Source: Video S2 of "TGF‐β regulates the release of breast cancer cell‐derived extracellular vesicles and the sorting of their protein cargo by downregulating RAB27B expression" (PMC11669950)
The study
The authors treat cultured human breast cancer cells with the cytokine TGF-β and test whether it affects the release and make-up of extracellular vesicles, the small membrane-bound particles that cells shed.

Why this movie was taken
It is one of a pair (Videos S1 and S2) from an assay comparing vehicle-treated and TGF-β-treated MDA-MB-231 cells. This one is probably the TGF-β-treated condition, judging by the order only; no label confirms it. Treatments were added for 2 days before imaging. The cells carry pHluorin-CD63 (green), a pH-sensitive fluorescent tag on a vesicle protein: dim in acidic compartments, it brightens suddenly when a multivesicular body fuses with the plasma membrane and its contents meet neutral pH. Single panel, live TIRF microscopy (100x lens, 37°C), which shows mainly the part of the cell near the glass. The stated imaging rate is 5 Hz (0.2 s per frame); the file has 450 frames, about 90 s if none were dropped. No clock or scale bar is visible in the frames supplied.

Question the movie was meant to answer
Do sudden fusion flashes occur in these cells, and how often, where and for how long?

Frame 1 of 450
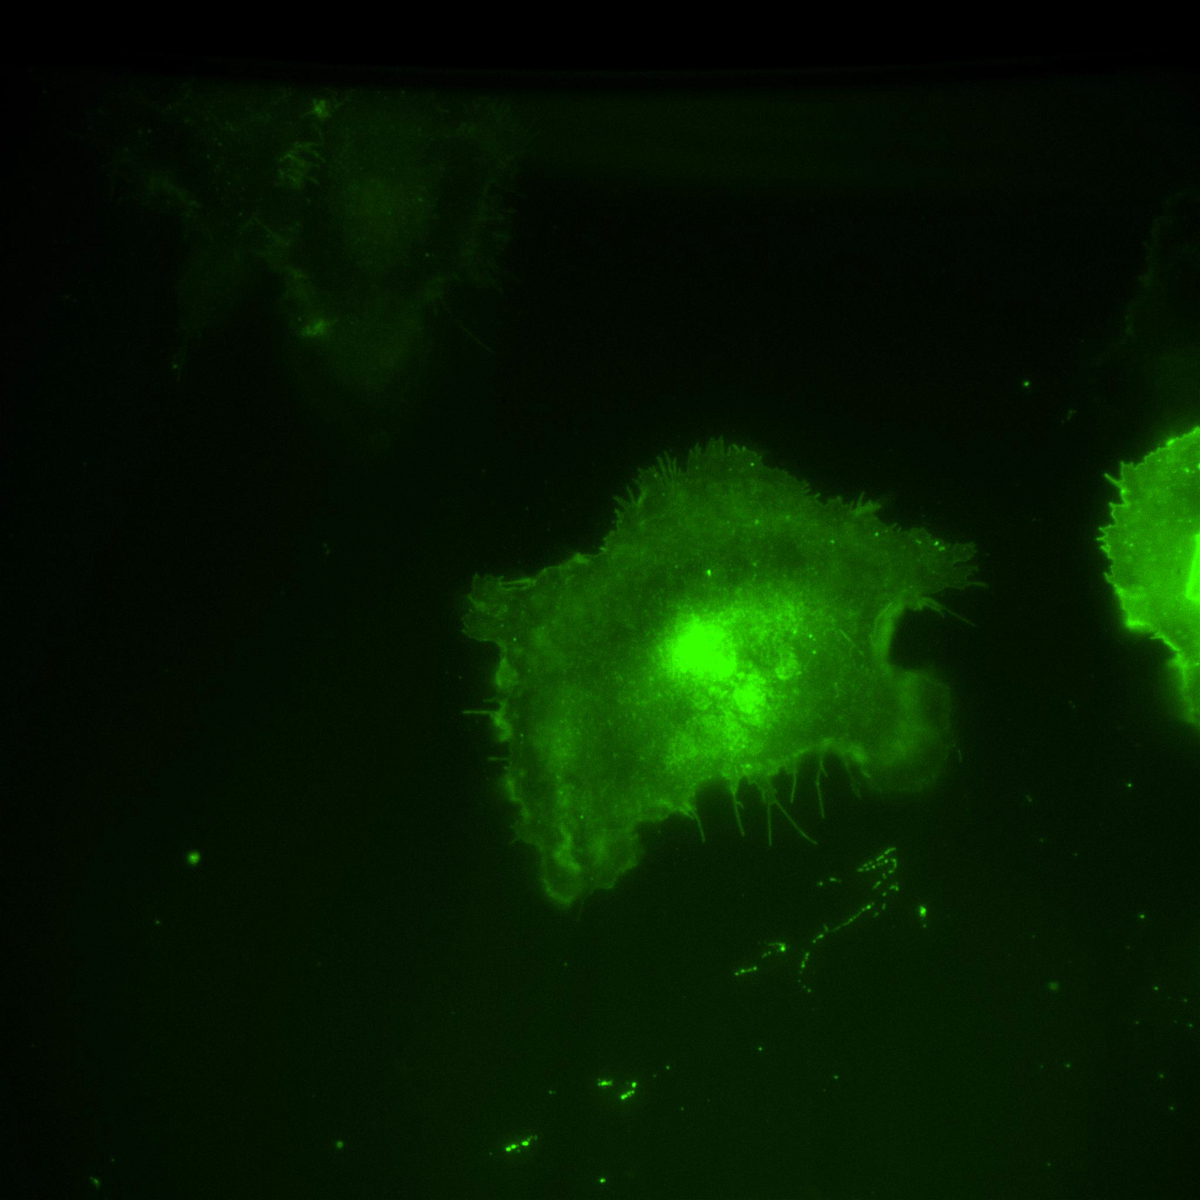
These breast cancer cells make CD63, a tetraspanin, and sort much of it onto the small vesicles packed inside multivesicular bodies. Such a body may go to a lysosome for degradation, or travel to the plasma membrane and fuse, releasing its vesicles as exosomes. The tag faces the acidic lumen, so pHluorin is quenched until fusion opens that lumen to the neutral medium. A flash should therefore mark a secretion event, and the movie tests how often, where and for how long flashes occur, probably after two days of TGF-β.

At the start, the central cell is well spread, with filopodia and ruffled edges outlined by CD63 already exposed on its surface. The intense patch near the cell centre is probably newly made CD63 in the near-neutral ER and Golgi, lit by light reaching deeper than ideal TIRF. Scattered puncta on the underside could be recently fused bodies, exosomes held beneath the cell, or endosomes not yet acidified; a single frame cannot separate these. Beaded tracks on the bare glass beyond the cell hold CD63 at neutral pH, and are probably retraction-fibre remnants or vesicles left by migrating cells. The neighbouring cells range from bright to faint, suggesting uneven reporter expression or contact with the glass. No fusion can be called yet.

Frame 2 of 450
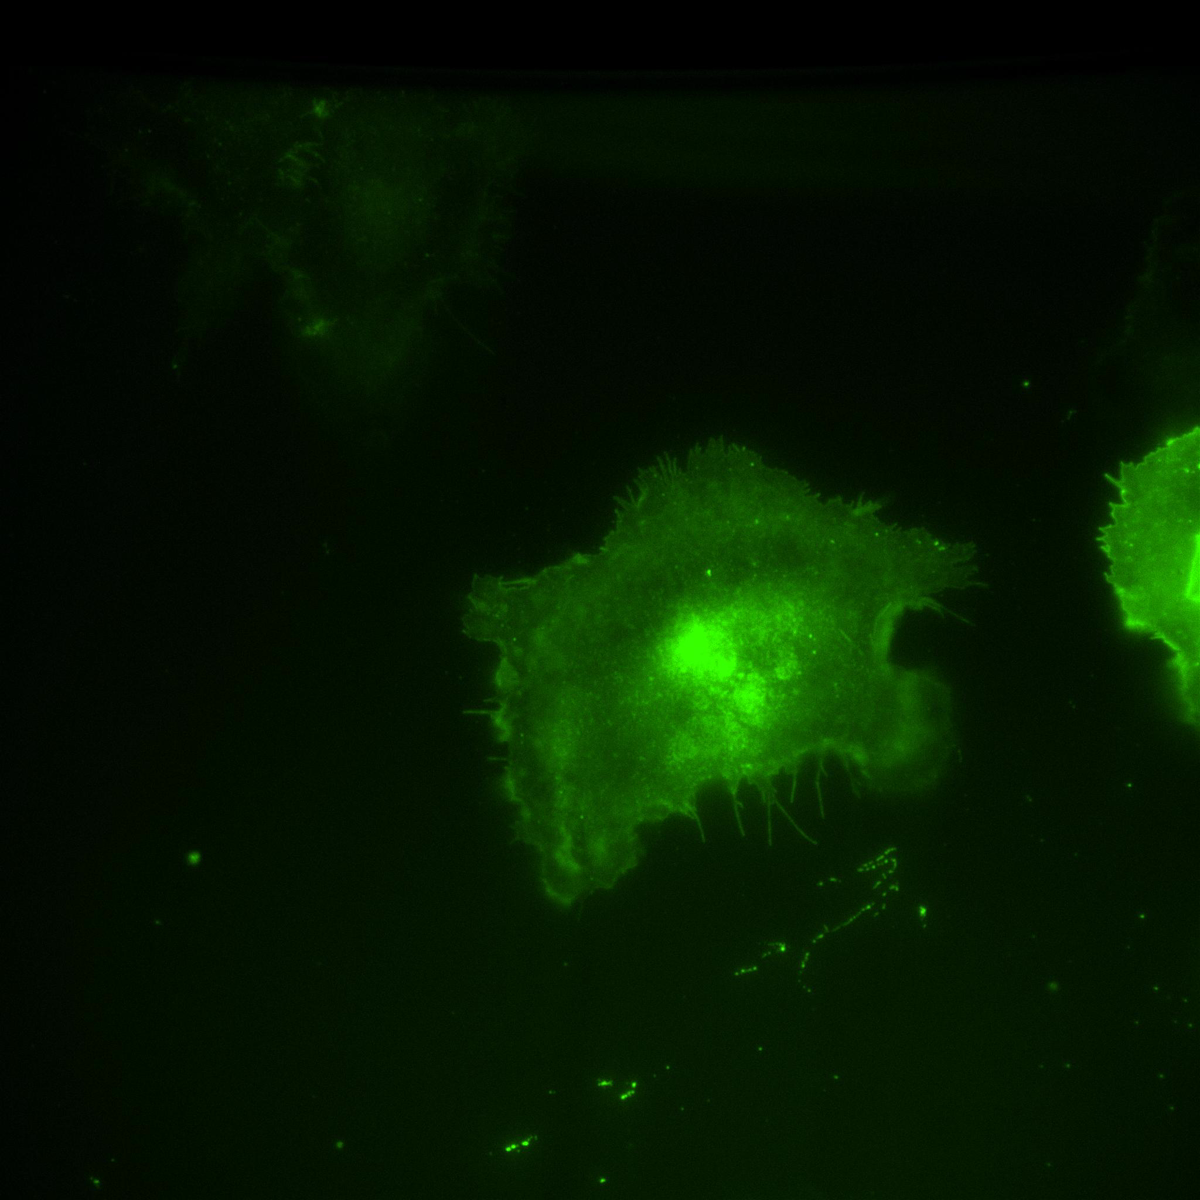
No multivesicular body visibly fused with the plasma membrane in this 0.2 s step. The puncta under the central cell, including the bright one just beyond the perinuclear patch and the cluster in the pointed protrusion, were already lit and stay in place, so none was caught at the moment its lumen opened. They could still be bodies that fused before recording began, because in other cells CD63-pHluorin fusion signals often outlast one frame by many seconds; whether these fade or persist will help separate them from stably attached vesicles.

The filopodia and ruffled edges also hold their shape, as expected for actin-driven movement over so short a time. The cells and the deposits on the glass look very slightly dimmer together, which fits bleaching or an illumination change better than CD63 being re-acidified or internalised. This pair therefore serves as a baseline, and says nothing yet about fusion rate.

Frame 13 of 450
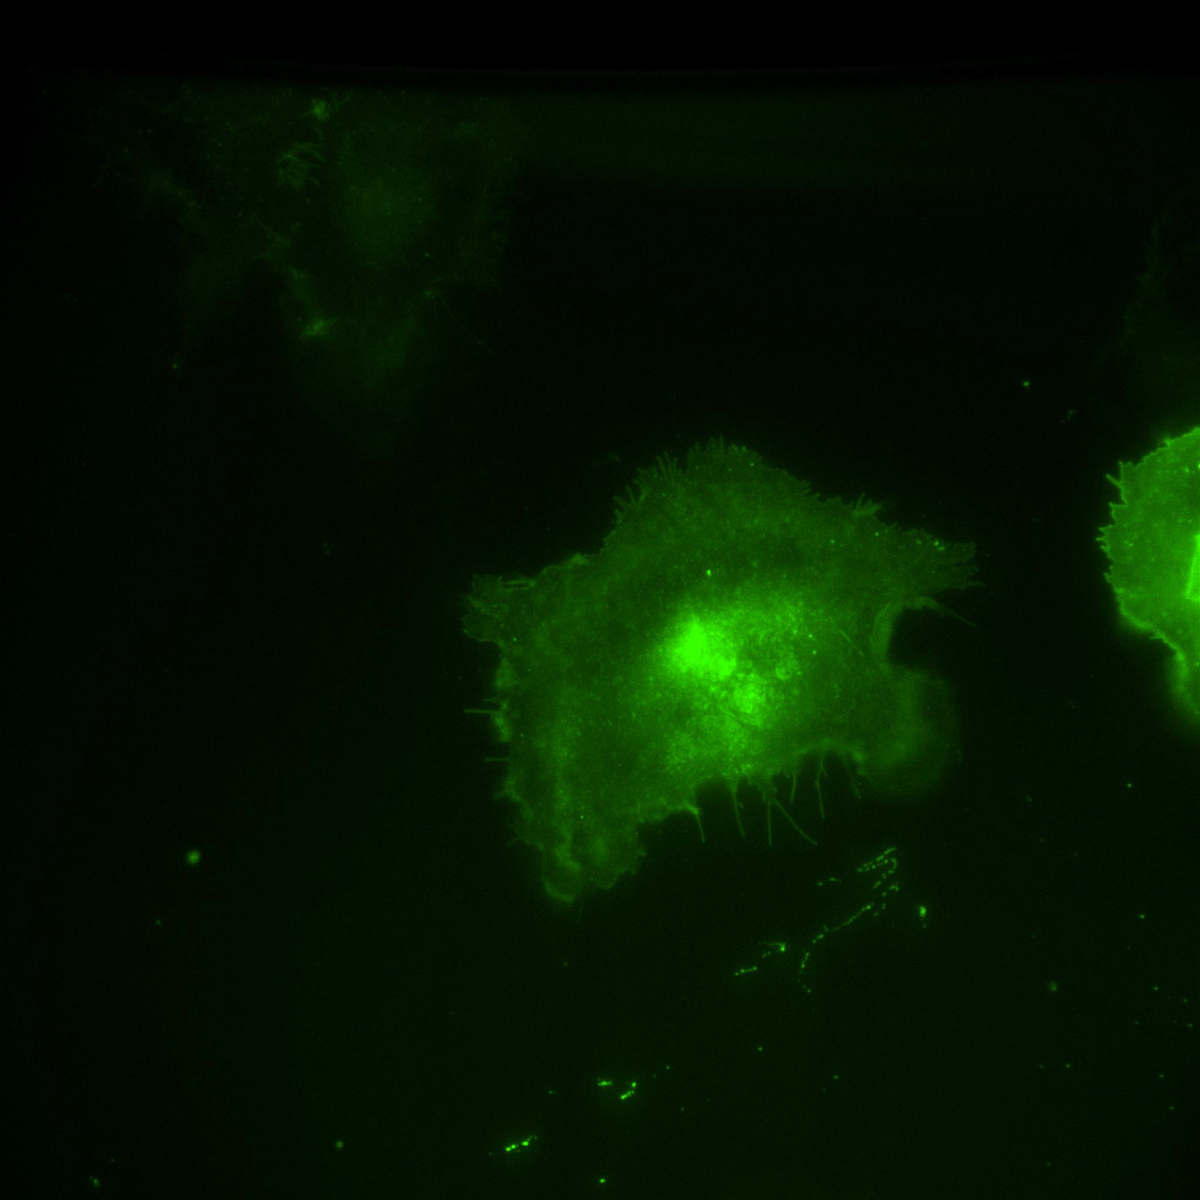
No multivesicular body convincingly fuses over these roughly 2 s. The bright punctum above the central cell's perinuclear patch and those in the pointed protrusion stay lit and nearly fixed, so they are held in place at near-neutral pH. That fits vesicles trapped beneath the cell or a fused body that is slow to disperse; this interval is too short to choose. One compact CD63 spot does sharpen in the faint neighbour at about 1.6 s, at the base of a thin fibre leaving its margin, but it arises within an already lit ruffle and shifts along it, so folding membrane or a moving vesicle explains it better than a lumen opening at a fixed site.

The membrane is more active than secretion here. The soft-edged lobe beside the concave notch spreads slightly outward, and the ruffle at the cell's lower tip changes shape, probably through actin remodelling of membrane partly lifted off the glass. Most filopodia stay put. The perinuclear patch and cell surface dim gradually together, which still suggests bleaching, since re-acidification would not be expected to dim surface CD63 so evenly.

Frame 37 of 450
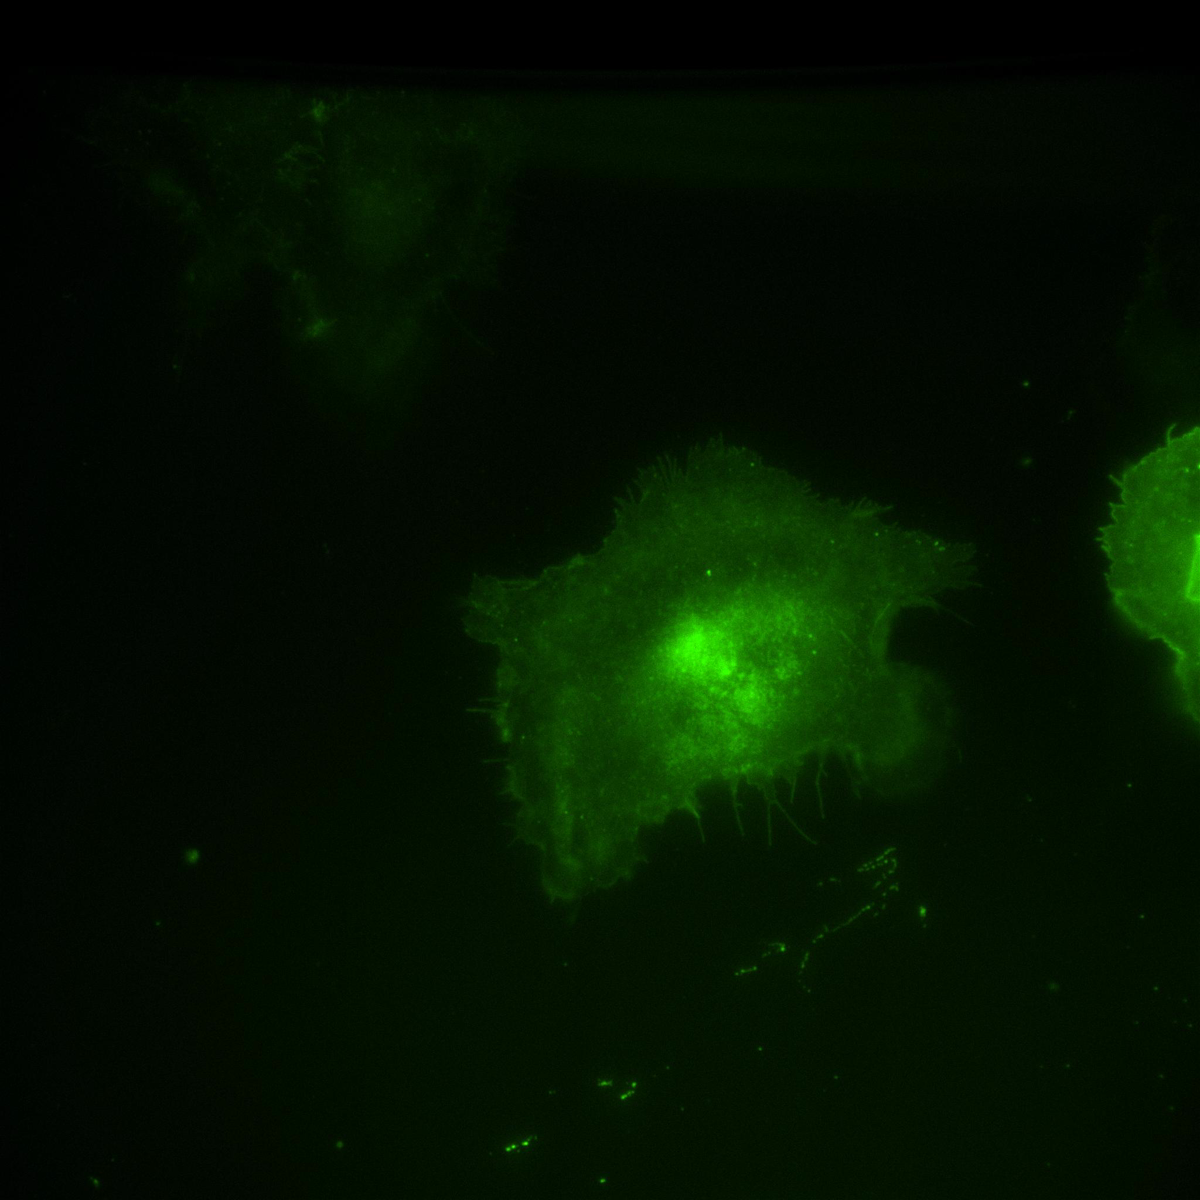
The bright neighbour gives the first good candidate for multivesicular body fusion. A CD63 punctum on its underside lights at about 5.6 s, peaks within 0.2 s, stays at one place and has mostly faded by about 6.8 s. No spot is seen approaching, as expected if an acidic body opens its lumen to neutral medium and its CD63 or vesicles then disperse. It is brief: in HeLa cells CD63-pHluorin bursts last nearly two minutes on average (PMC5839777), so a small carrier with little to release is also possible.

The faint neighbour's margin carries a different kind of signal. A punctum sharpens there at about 5.4 s but is a broad blur by 6 s, which suggests a vesicle moving toward and away from the glass. A CD63-positive particle on the bare glass between the central cell and its bright neighbour jumps between positions from about 6.2 s, so it is probably drifting in the medium.

The bright neighbour also shoots out a short, curved protrusion at about 4 to 5 s, probably driven by actin. The central cell's soft-edged lobe stops spreading and becomes fainter with a clearer rim, while its older puncta persist.

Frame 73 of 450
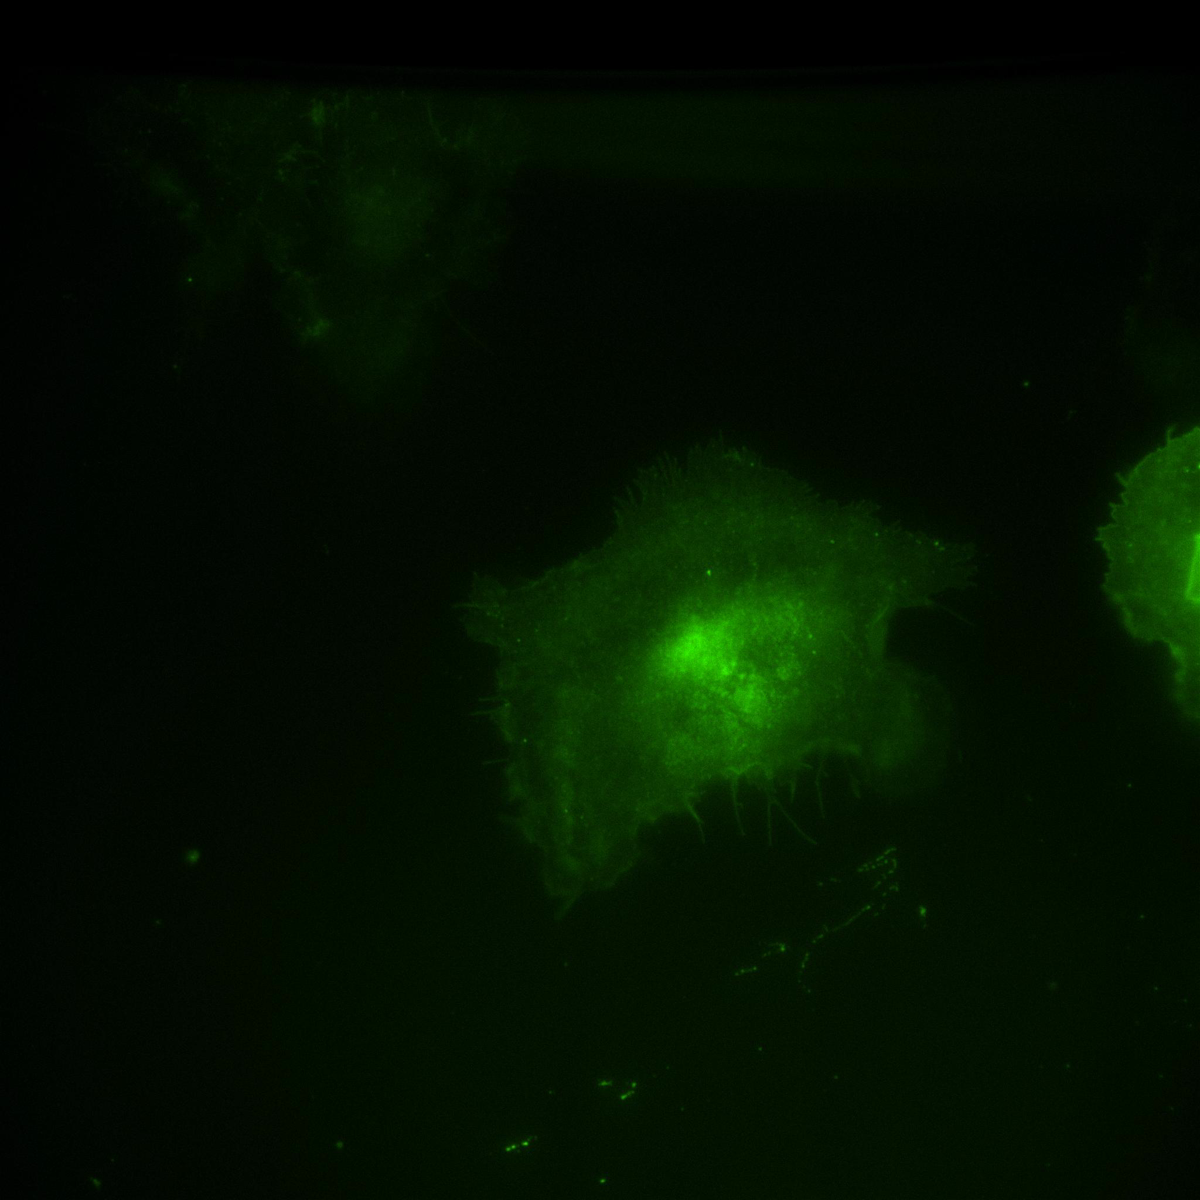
No new fusion is convincing in this interval; the most active signal is a CD63 vesicle bobbing at the margin of the faint neighbour. It sharpens at about 8.2 s, spreads into a dim blur near 12 to 12.6 s, sharpens again by 13.2 s and shifts slightly between these states. A single lumen opening would brighten once at a fixed site and then fade, so a loosely tethered vesicle moving toward and away from the glass fits better. Its source is unseen, so it may still be an exosome released earlier.

A small spot near the central cell's left margin stands out more clearly now, but it was already lit and keeps a nearly steady brightness while the membrane around it dims, so it is not a fusion either.

The drifting particle on the bare glass is gone within about a second, supporting a floating vesicle or fragment. The older puncta beneath the central cell remain, further favouring long-lived deposits. That cell's lower ruffle flattens and leaves a short spike at its tip, probably through actin remodelling, while its soft-edged lobe keeps fading amid the general dimming.

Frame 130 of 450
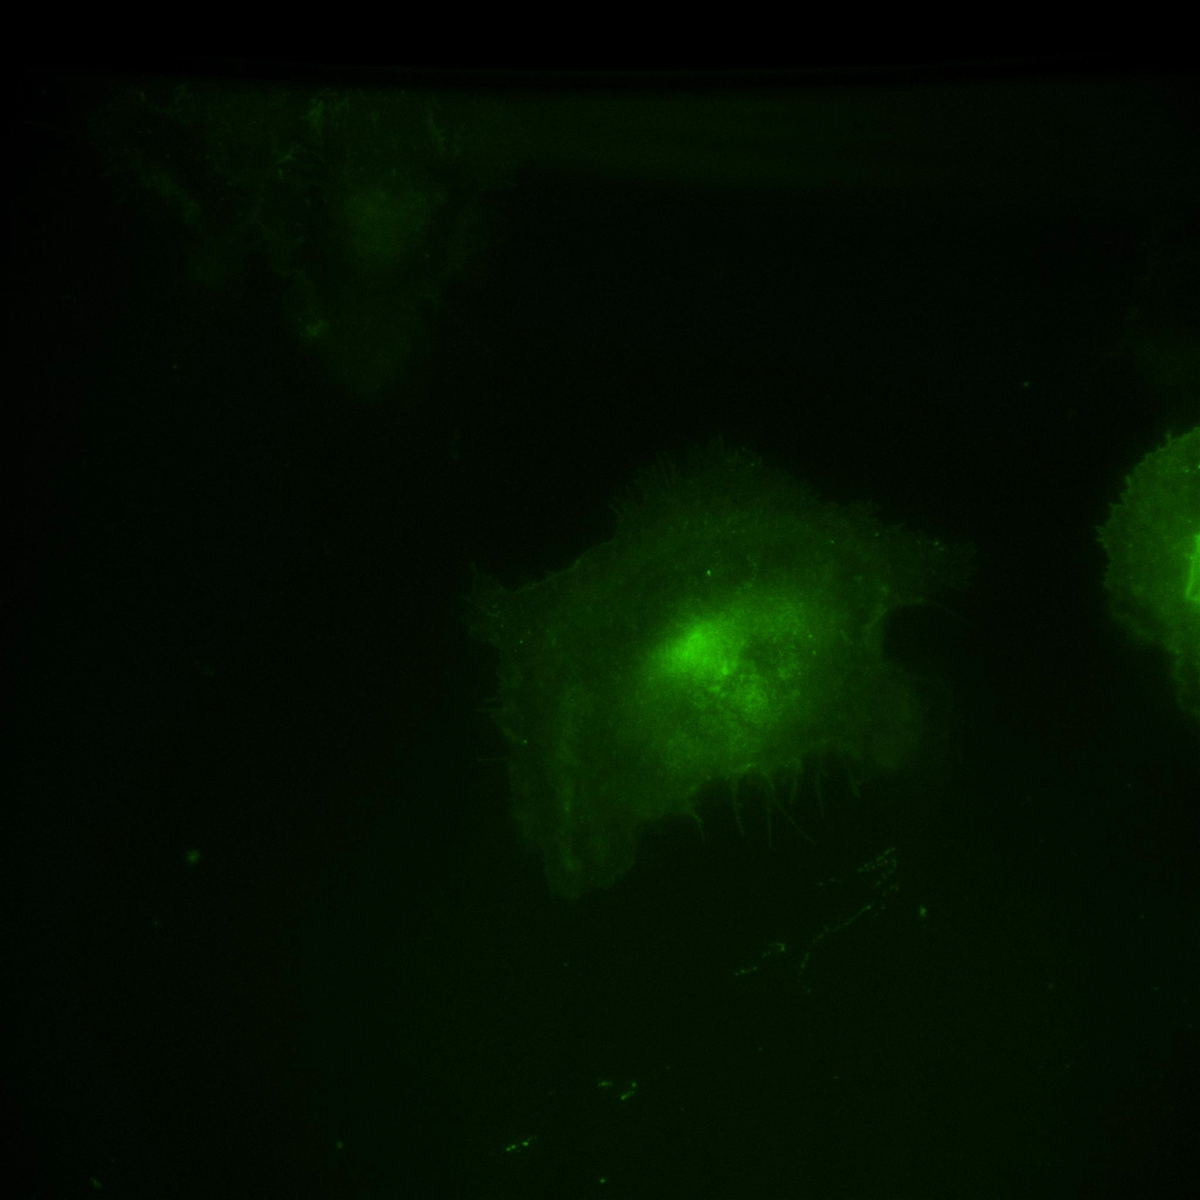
The cells now give two clear, brief candidates for multivesicular body fusion. In the central cell, a CD63 punctum lights within one 0.2 s step at about 18.4 s in the periphery leading to the pointed protrusion, and fades in place over about 0.8 s. In the bright neighbour, another lights at about 19.0 s near the lower margin, holds its position and is gone by about 20.2 s. Sudden onset without an approaching spot fits an acidic lumen opening to neutral medium. Loss within about a second, while older puncta stay lit, suggests that exosomes left quickly or that CD63 spread into the plasma membrane; re-acidification is also possible.

The faint neighbour's bobbing vesicle stays sharp until about 18.6 s, blurs, and leaves the evanescent field by about 22 s, as a tethered vesicle that drifts off would.

The central cell draws in its lower spike, leaving a rounded tip, and its soft-edged lobe retracts toward the cell body, reversing its earlier spread, probably through actomyosin contraction. Perinuclear CD63 becomes patchier, with a darker area beside the brightest region; organelles may be rearranging, but bleaching or focus drift could contribute.

